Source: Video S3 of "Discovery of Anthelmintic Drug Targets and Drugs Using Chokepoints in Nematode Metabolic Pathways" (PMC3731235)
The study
The authors compare the genomes of 10 nematode species to find enzymes that catalyse a reaction consuming a unique substrate or making a unique product, pick existing drug-like compounds expected to act on them, and test seven of these compounds on living worms.

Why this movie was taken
It belongs to the compound screen in Caenorhabditis elegans. Compound 2 is carbidopa, a known inhibitor of DOPA decarboxylase, dissolved in DMSO. In the screen, about 20 L1 larvae were put in each microtiter well with 50 µl nematode growth medium and 1% E. coli; five doses from 0.078 to 20 ppm were used. Motility was measured by camera at 48 h, when larvae reach about L4, and checked by eye at 72 h. The dose and time point of this clip are not stated. It is a single transmitted-light view without fluorescent markers, labels, clock or scale bar; the frame interval is not given. A separate movie shows control worms.

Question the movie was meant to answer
How do C. elegans move and look after exposure to compound 2?

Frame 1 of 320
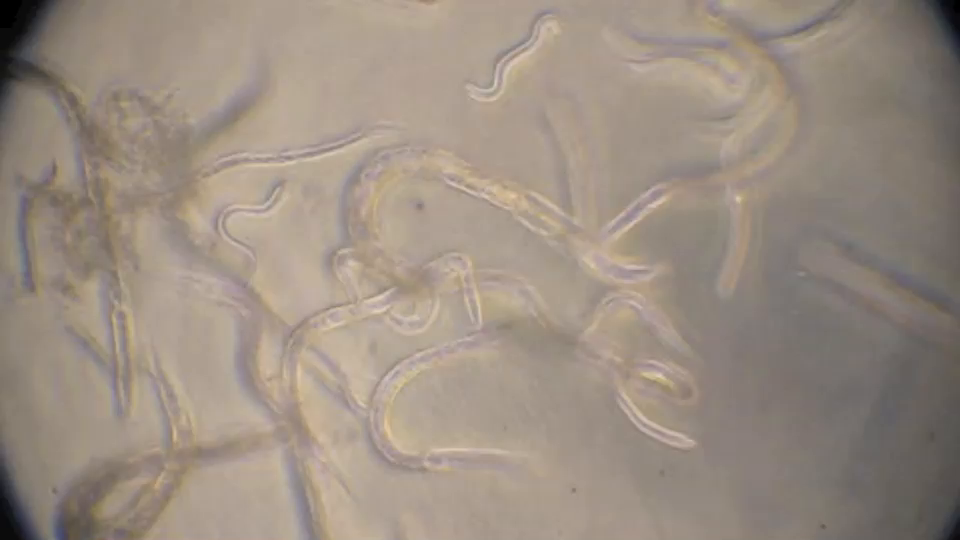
The animals are C. elegans in liquid, each a transparent tube of cuticle, body-wall muscle, pharynx and gut held stiff by internal pressure. Cholinergic motor neurons contract muscle on one side while GABAergic neurons relax the other, and alternating bends travel along the body. Carbidopa should block the decarboxylase that makes dopamine from L-DOPA and serotonin from 5-HTP; in C. elegans one enzyme, BAS-1, serves both (PMC514703). From other work, these amines tune locomotion, feeding and egg laying rather than drive muscle directly, so losing them should alter the pattern of movement more readily than paralyse the worm. Strong paralysis would suggest wider effects, perhaps on related decarboxylases. The clip asks how much movement remains.

At this moment the bodies are intact and mostly smoothly curved. Long, thick worms with granular interiors, probably the gut and other internal tissue, lie across one another at several depths, some in hooks or a tight loop, beside a clump that is probably bacteria and debris. Two much smaller, slender larvae hold S-shaped postures. Swimming worms mostly form C shapes, whereas S shapes are typical of crawling (PMC3969370), so these postures do not by themselves point to swimming. The size mix could mean new offspring or uneven growth; without the dose or age, I can't tell. A still posture cannot separate active bending from paralysis, so motility remains open.

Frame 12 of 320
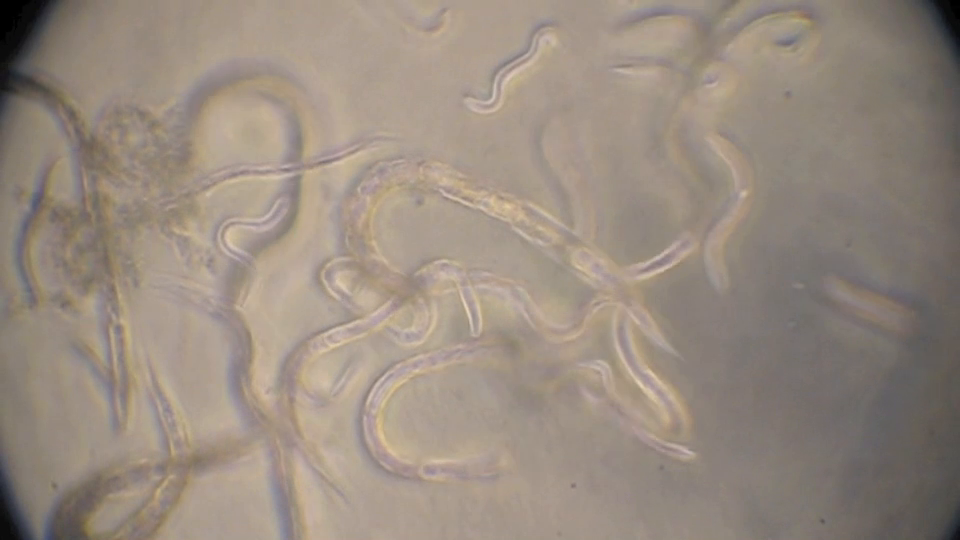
Several treated worms are actively bending, so their motor circuit and body-wall muscle still work. The long worm beside the clump swings its middle across to the opposite side while its far end curls back into a deep hook. This builds steadily in one direction, as expected if muscle shortens on one side while the other relaxes. The clump and neighbouring bodies only shift together by a fraction of a worm length, so fluid flow or drift of the field cannot be the main cause of this change in shape. The tangled worms at the upper right also change curvature, and the tight loop among the central worms opens into a longer bend.

Activity is uneven: the thick granular worm and its C-shaped neighbour largely keep their posture. The two small larvae also hold nearly the same S shapes, so they show no sign of active bending yet; they could be resting, impaired or dead. Complete paralysis of the group is excluded, but without a frame interval or the control, I can't say whether carbidopa slows the worms.

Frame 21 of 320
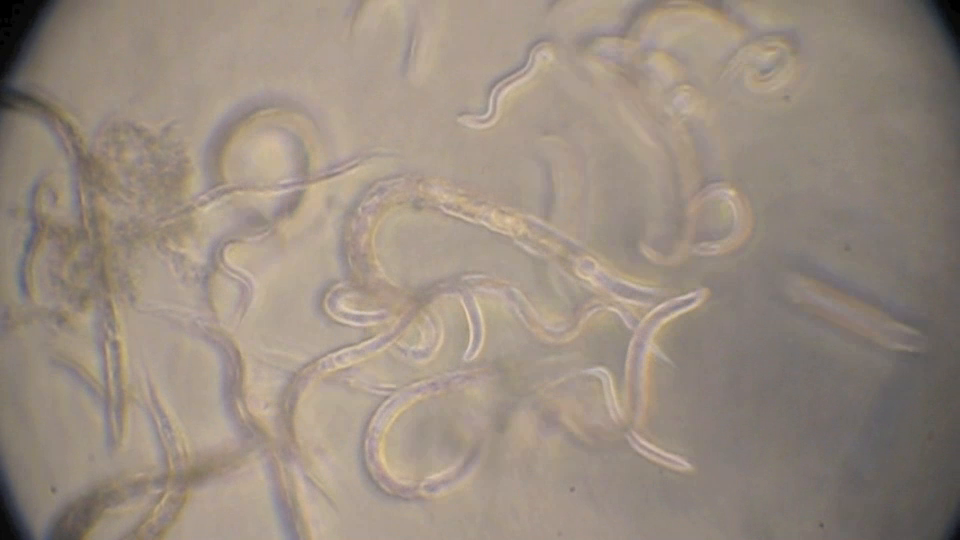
Bending is spreading through the group, with both deepening and relaxing curves, so body-wall muscle is being driven and released rather than locked in spasm. The long worm beside the clump closes its hook into a nearly complete ring. The slender worm near the upper right likewise curls steadily from a shallow arc through a hook into an almost closed loop. Meanwhile, the active worm at the end of the thick granular animal unfolds: its free end slides out past that animal's tip and curves outward, turning a narrow loop into a gentle arc. The C-shaped worm also draws its free end inward, so it was not inactive.

The small larva beside the clump looks flatter and blurred in its upper arm, but only where the long worm's out-of-focus body crosses it. A push or optical overlap explains this at least as well as the larva's own muscle. The other larva keeps its shape and shifts slightly with the scene, and the thick worm remains unbent by any visible new wave.

Tight coils could reflect altered amine modulation, but untreated worms also make deep turns, so this isn't evidence of a carbidopa effect.

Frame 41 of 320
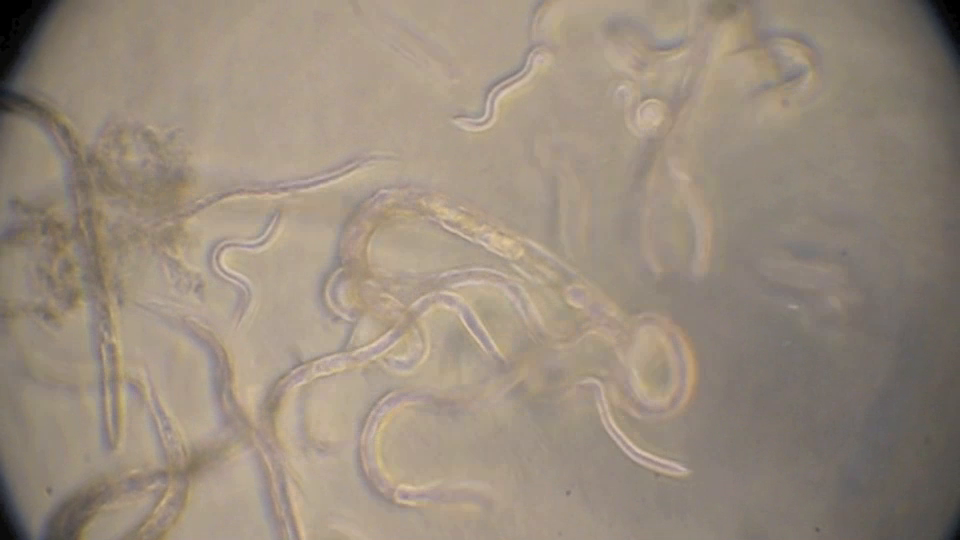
The treated worms are reversing their bends, the clearest sign so far that dorsal and ventral muscle can be driven in alternation. The worm at the end of the thick granular animal straightens, then bends to the opposite side, passing through a C to a nearly closed loop. That sequence probably reflects motor neurons switching excitation from one muscle side to the other while the first side relaxes. The C-shaped worm nearly closes its loop and then swings its free end out again, while the tightly curled upper-right worm unwinds, so these coils are not locked contractions.

The thick worm's round internal bulb, probably the pharynx's terminal bulb, shifts modestly downward. Because its neighbour curls against it at the same time, a push is as plausible as its own muscle. The small larva beside the clump keeps its S as its upper arm returns to focus; the other larva still shows no bending. Carbidopa has not abolished alternation here, though coordination and speed remain uncompared with control.

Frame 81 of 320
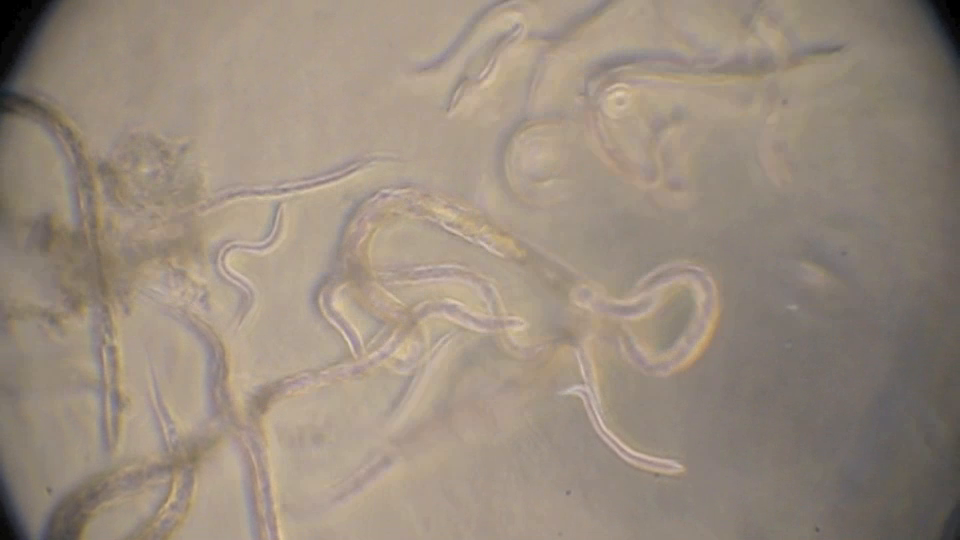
The thick granular worm is moving its head while its body stays arched, so it isn't paralysed as its still trunk suggested. Beyond the probable terminal bulb, its tapered tip points downward, then curves up the other way, including when its neighbour has swung clear. That favours its own muscle over the push I suggested earlier. In C. elegans, nerve-ring motor neurons drive head muscle partly separately from ventral-cord circuits, so a head can search while the trunk rests; why this trunk is quiet remains unknown.

The neighbour uncoils into a long, shallow S that reaches away from the group, then curls back; the closed loop now is probably its free end overlapping the thick worm's head. This repetition shows its muscle can recover and contract again. The C-shaped worm apparently straightens and swings out of focus.

The upper small larva loses its S and becomes almost straight, but this begins just as another worm's end reaches its upper tip. A partial S returns once that worm moves on, and the shape changes again as more bodies cross it. Being stretched and springing back passively is therefore as plausible as active bending. The larva by the clump barely changes.

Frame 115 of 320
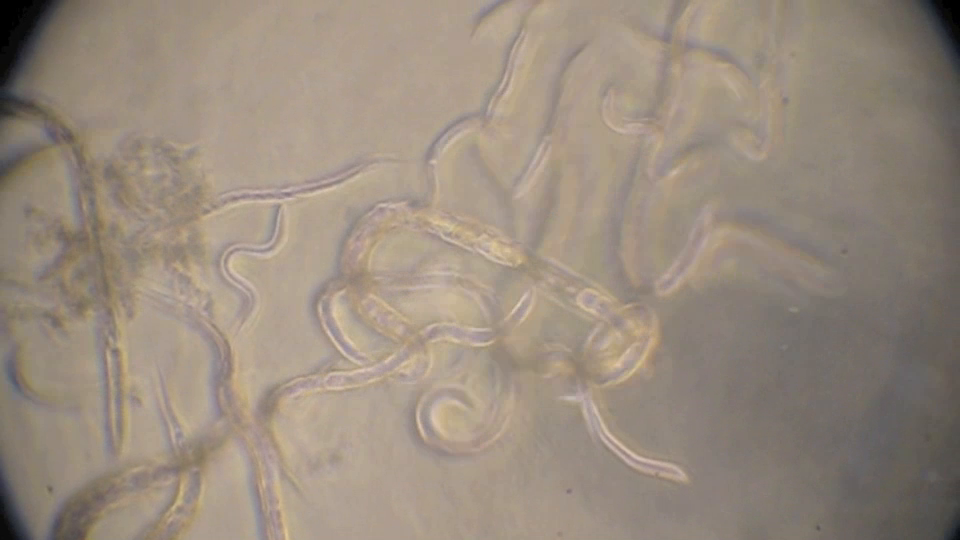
The upper-right worm unfolds and stretches out, then puts a sharp bend near its leading end, so it can release one deep curve and form another. Its loop opens and its body straightens toward the thick worm's head. There the end turns aside, and for a short time the segment beyond the turn lengthens while the turn stays put, as if the worm slides a little way through its own bend. In C. elegans, B-type motor neurons sense bending of the segment ahead and pass the bend tailward, which would produce this. The end then swings upward and meets a separate, out-of-focus worm that was already bending nearby. The two look like one long body, so the apparent length beyond the turn is not evidence of sustained travel.

Below the thick worm, another animal goes from nearly straight to a wide loop, then tightens into a spiral. It is probably the C-shaped worm re-curling, so its straightening was temporary. The thick worm's neighbour draws its open loop tightly around the head region, hiding any head movement.

The larva by the clump and the slender worm below that head barely change. The upper small larva alternates between nearly straight and a weak S while other bodies touch it, so its own activity is uncertain.

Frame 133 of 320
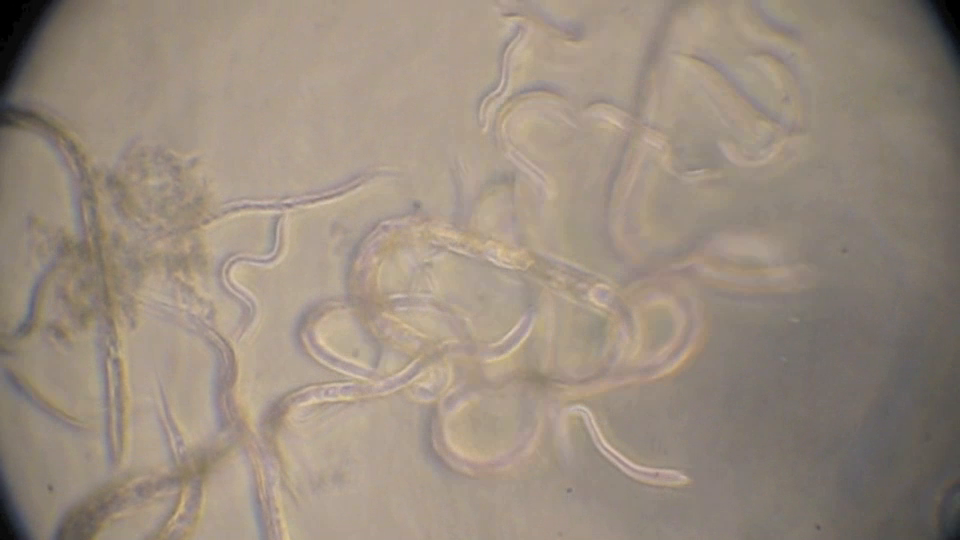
The tight coils on two treated worms are relaxing, so the muscle that held them is releasing while the rest of each body stays mobile. The spiral below the thick worm stays tight at first, then widens steadily into an open loop. The worm wrapped around the thick worm's head holds its coil longer, then widens it smoothly over the last few frames into a broad open loop. That is a held posture rather than locked contraction, perhaps sustained one-sided motor drive, although entanglement could also have kept it coiled.

Over the same last frames, new arches rise among the upper worms and a curved worm at the far edge of the clump straightens, each in gradual steps. These overlap in time, but each worm follows its own course, so I wouldn't read them as a synchronised burst.

The upper-right worm bends and re-bends near the same place, ending as a hairpin, which gives no support to sustained travel. The thick worm's uncovered head curves downward while its trunk stays arched. The larva by the clump and the slender worm below that head still barely change, keeping activity uneven.

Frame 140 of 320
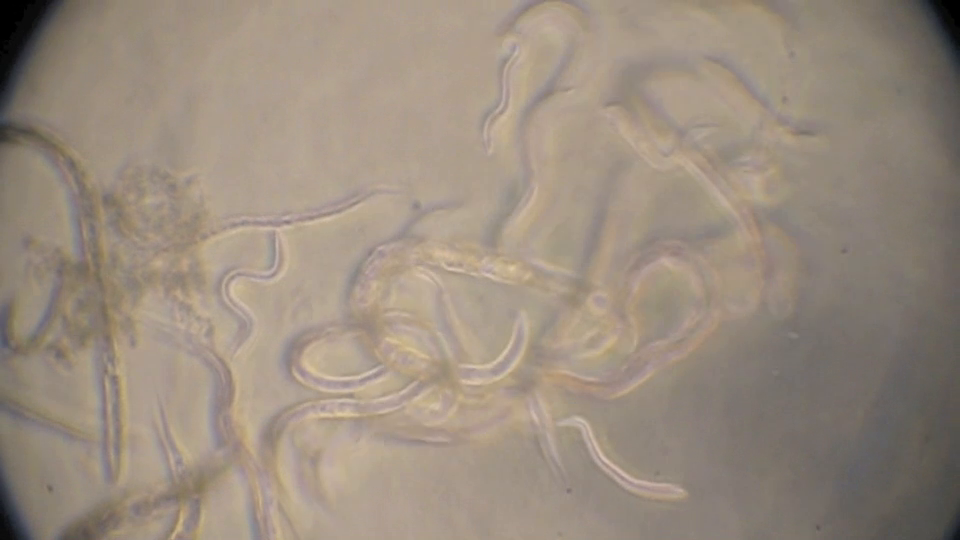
The upper-right worm is reversing its bend, so the muscle that formed its hairpin has relaxed and the opposing side has probably been driven. Its free end first curls over and down; the hairpin then opens and the body reappears as a long arc bowed the other way. Its middle passes out of focus partway, so a roll or a change of depth could contribute. This supports the alternation seen earlier, but not forward travel.

Below the thick worm, the wide loop holds at first, then flattens into a shallow curve, finishing the uncoiling of the former spiral. The body around the thick worm's head keeps its open loop, so neighbours are not moving in step, as expected if each worm's own circuit sets its timing. By the clump's far edge, another worm deepens its bend into a hook.

The thick worm's trunk stays arched while its head seems to tuck further under, though overlap blurs this. The larva by the clump and the slender worm below that head remain nearly unchanged.

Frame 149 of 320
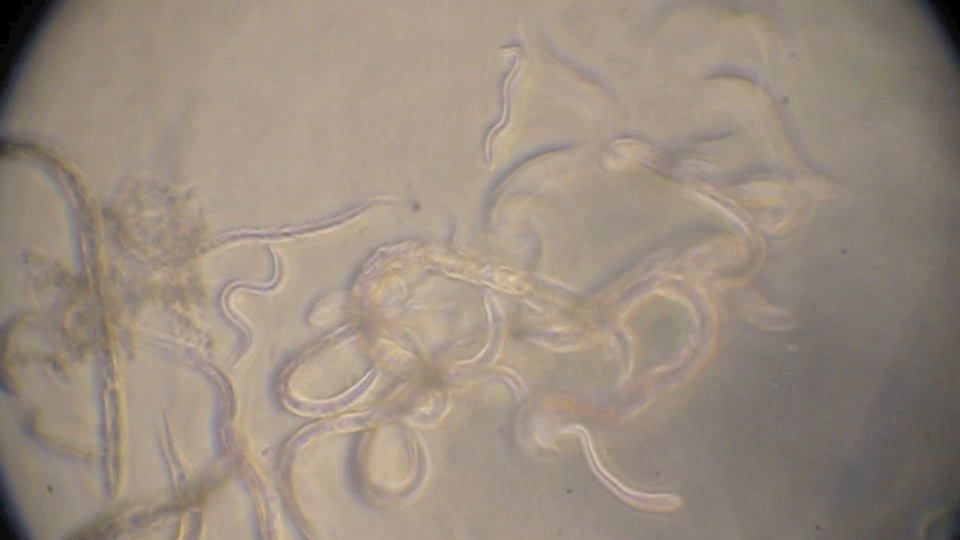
The worm below the thick animal coils again soon after uncoiling, so its motor circuit can drive a deep bend, release it and drive another. Its free end first swings down, then hooks upward until the body closes into a teardrop loop. Such a focal bend probably reflects strong drive to muscle on one side of one region, with the opposite side relaxed.

The upper-right worm keeps its middle bowed while its free end rounds over and curls under and its other end tightens into a hook. Adjacent body regions are therefore adjusting curvature separately, though depth changes blur the tip. An out-of-focus worm near the upper small larva straightens from an S and then bows into an arc, while a slender body inside the thick worm's arch sweeps its free end back toward that trunk.

The thick worm's trunk, both small larvae and the slender worm below its head largely keep their postures. Carbidopa has left repeated bending intact in some animals; slowing remains untested.

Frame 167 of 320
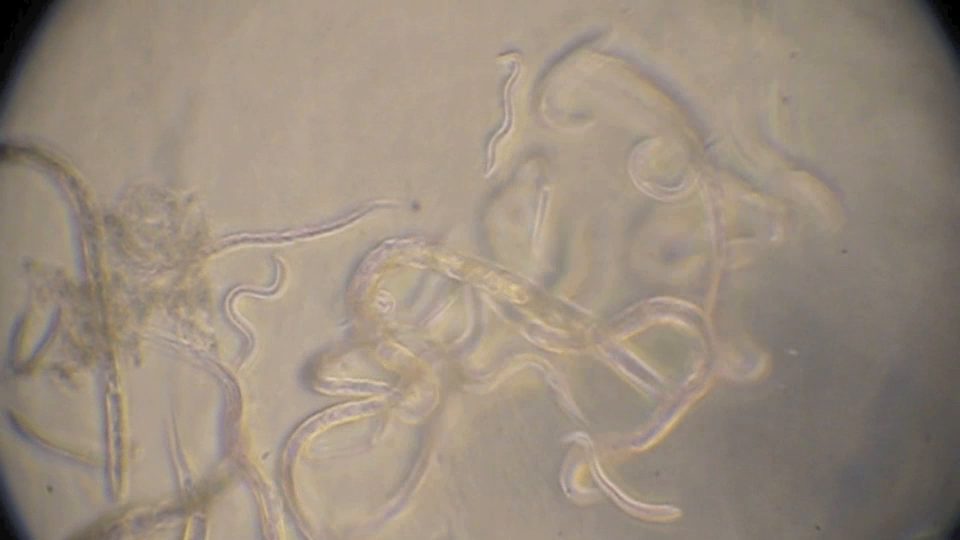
Treated worms are still switching bends from one side to the other, clearest in the upper-right worm. Its rounded tip first unrolls and reaches out nearly straight, then curls the opposite way into an almost closed ring, while its bowed middle straightens. Muscle on the formerly shortened side has therefore probably relaxed as the opposing side was driven, though a roll could produce part of the reversal.

The worm below the thick animal holds its teardrop coil, then opens it quickly into a wide arc, a second coil-and-release cycle. The body looped outside the thick worm's arched trunk, at the end away from its head, does the reverse and folds into a narrow hairpin, while the loop around the head stays open. This fits each animal setting its own timing, although contact could contribute. Two out-of-focus worms near the upper small larva also coil and reopen.

Inside the right-hand loop, a curved body end straightens and reaches farther across. It continues the line of the thick worm beyond its probable terminal bulb, so it is probably that worm's own head straightening while the trunk stays arched. The larva by the clump still barely changes. Bending persists, but its rate relative to control remains unknown.

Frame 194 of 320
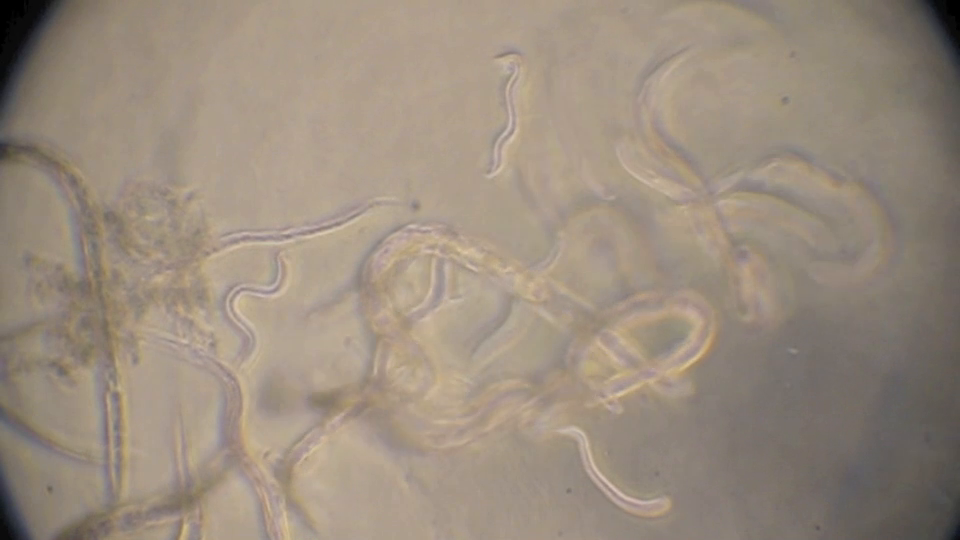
The worm making the right-hand loop closes it by bending along much of its body, so its muscle appears to have shortened along one side over a long stretch rather than at a single hinge. Its far side first stays fairly broad; then a tapered end curls in beside the thick worm and the opposite end draws back along the loop until the two overlap as a compact oval. The thick worm's probable head, lying straight across the loop with the round bulb at its inner end, barely shifts and comes to project beyond the shrinking edge, so the loop is uncovering it.

The worm below the thick animal recoils, holds for a while, then probably opens into the wavy body there now, a third coil-and-release cycle. The hairpin outside the thick worm's arched trunk holds almost throughout and is gone at the end. The upper-right worm's lower hook straightens too, showing that curvature is still adjustable there.

The thick trunk and both small larvae hold their postures. The slender worm below lifts its blunt tip slightly, too slowly to tell muscle from a passive push.

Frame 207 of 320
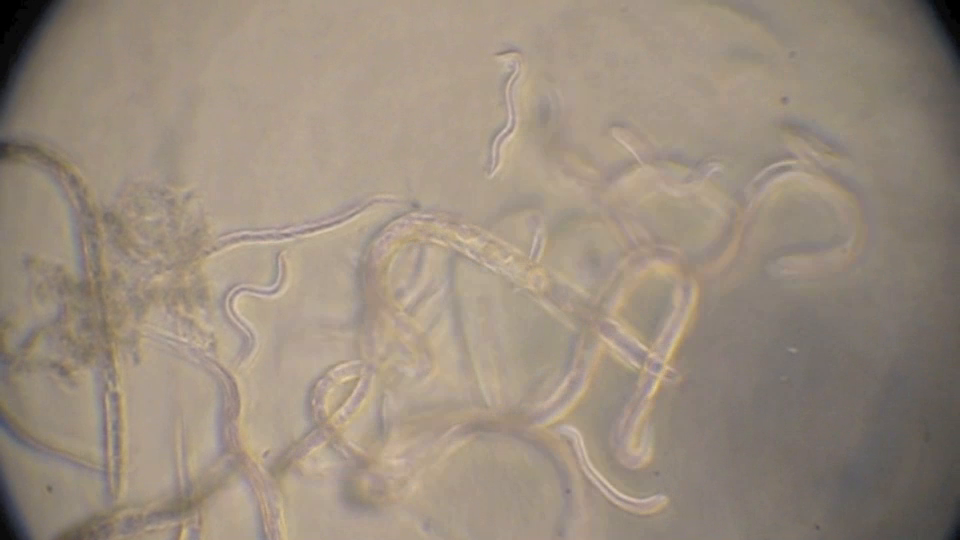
The looping worm is opening its loop again, so the long one-sided contraction that closed it is relaxing. The oval first lengthens, then its overlapping ends separate and the free end swings down and out, leaving an open, inverted-U bend. Its apex shifts along as the loop grows, so the bend may also be moving through the body, or the body sliding through it. Its other limb now looks continuous with the worm below the thick animal, so the loop and that coiling body may be one worm, though overlap could create the join.

The thick worm's head, crossing the loop beyond the probable terminal bulb, turns its tip slightly while the trunk stays arched, fitting head-muscle drive without a trunk wave.

Near the other side of that arch, a body curls into a small tight loop as the larger one opens. The upper-right tangle separates into hooks and arcs, with the greatest change late. Both small larvae still hold their shapes, and the slender worm below keeps its curve with the tip slightly raised.

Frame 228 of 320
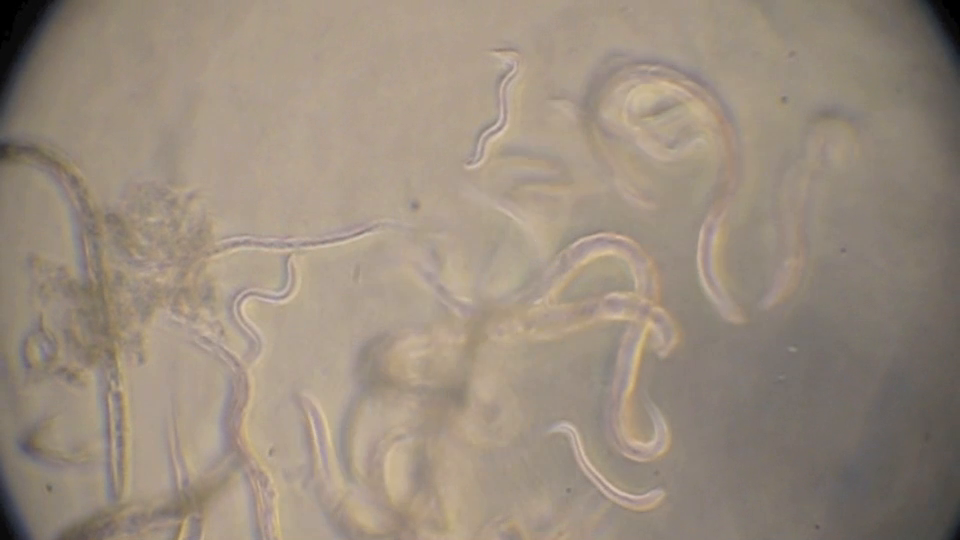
The thick granular worm's trunk finally gives up its long-held arch, so it was not fixed in that posture. It holds while neighbouring bodies shift and blur beneath it, then the arch collapses abruptly late in the interval. What is probably its front end now lies almost level, with the tip hooked down. Its own trunk muscle may have fired after a long rest, but the moving tangle could have dragged or released it, and blur hides how the bend spread. The slender worm from the clump, which had reached the arch, drops and straightens at that end as the arch goes, as contact with it would predict.

The upper-right worm straightens, curls its leading end into a ring, then extends a body end below it, so deep bending and release still alternate there. The looping worm keeps its inverted U while its free end turns up into a J, a local adjustment. The upper small larva's lower end swings aside at the end, perhaps pushed by an adjacent blurred body. The slender worm below still holds its shape.

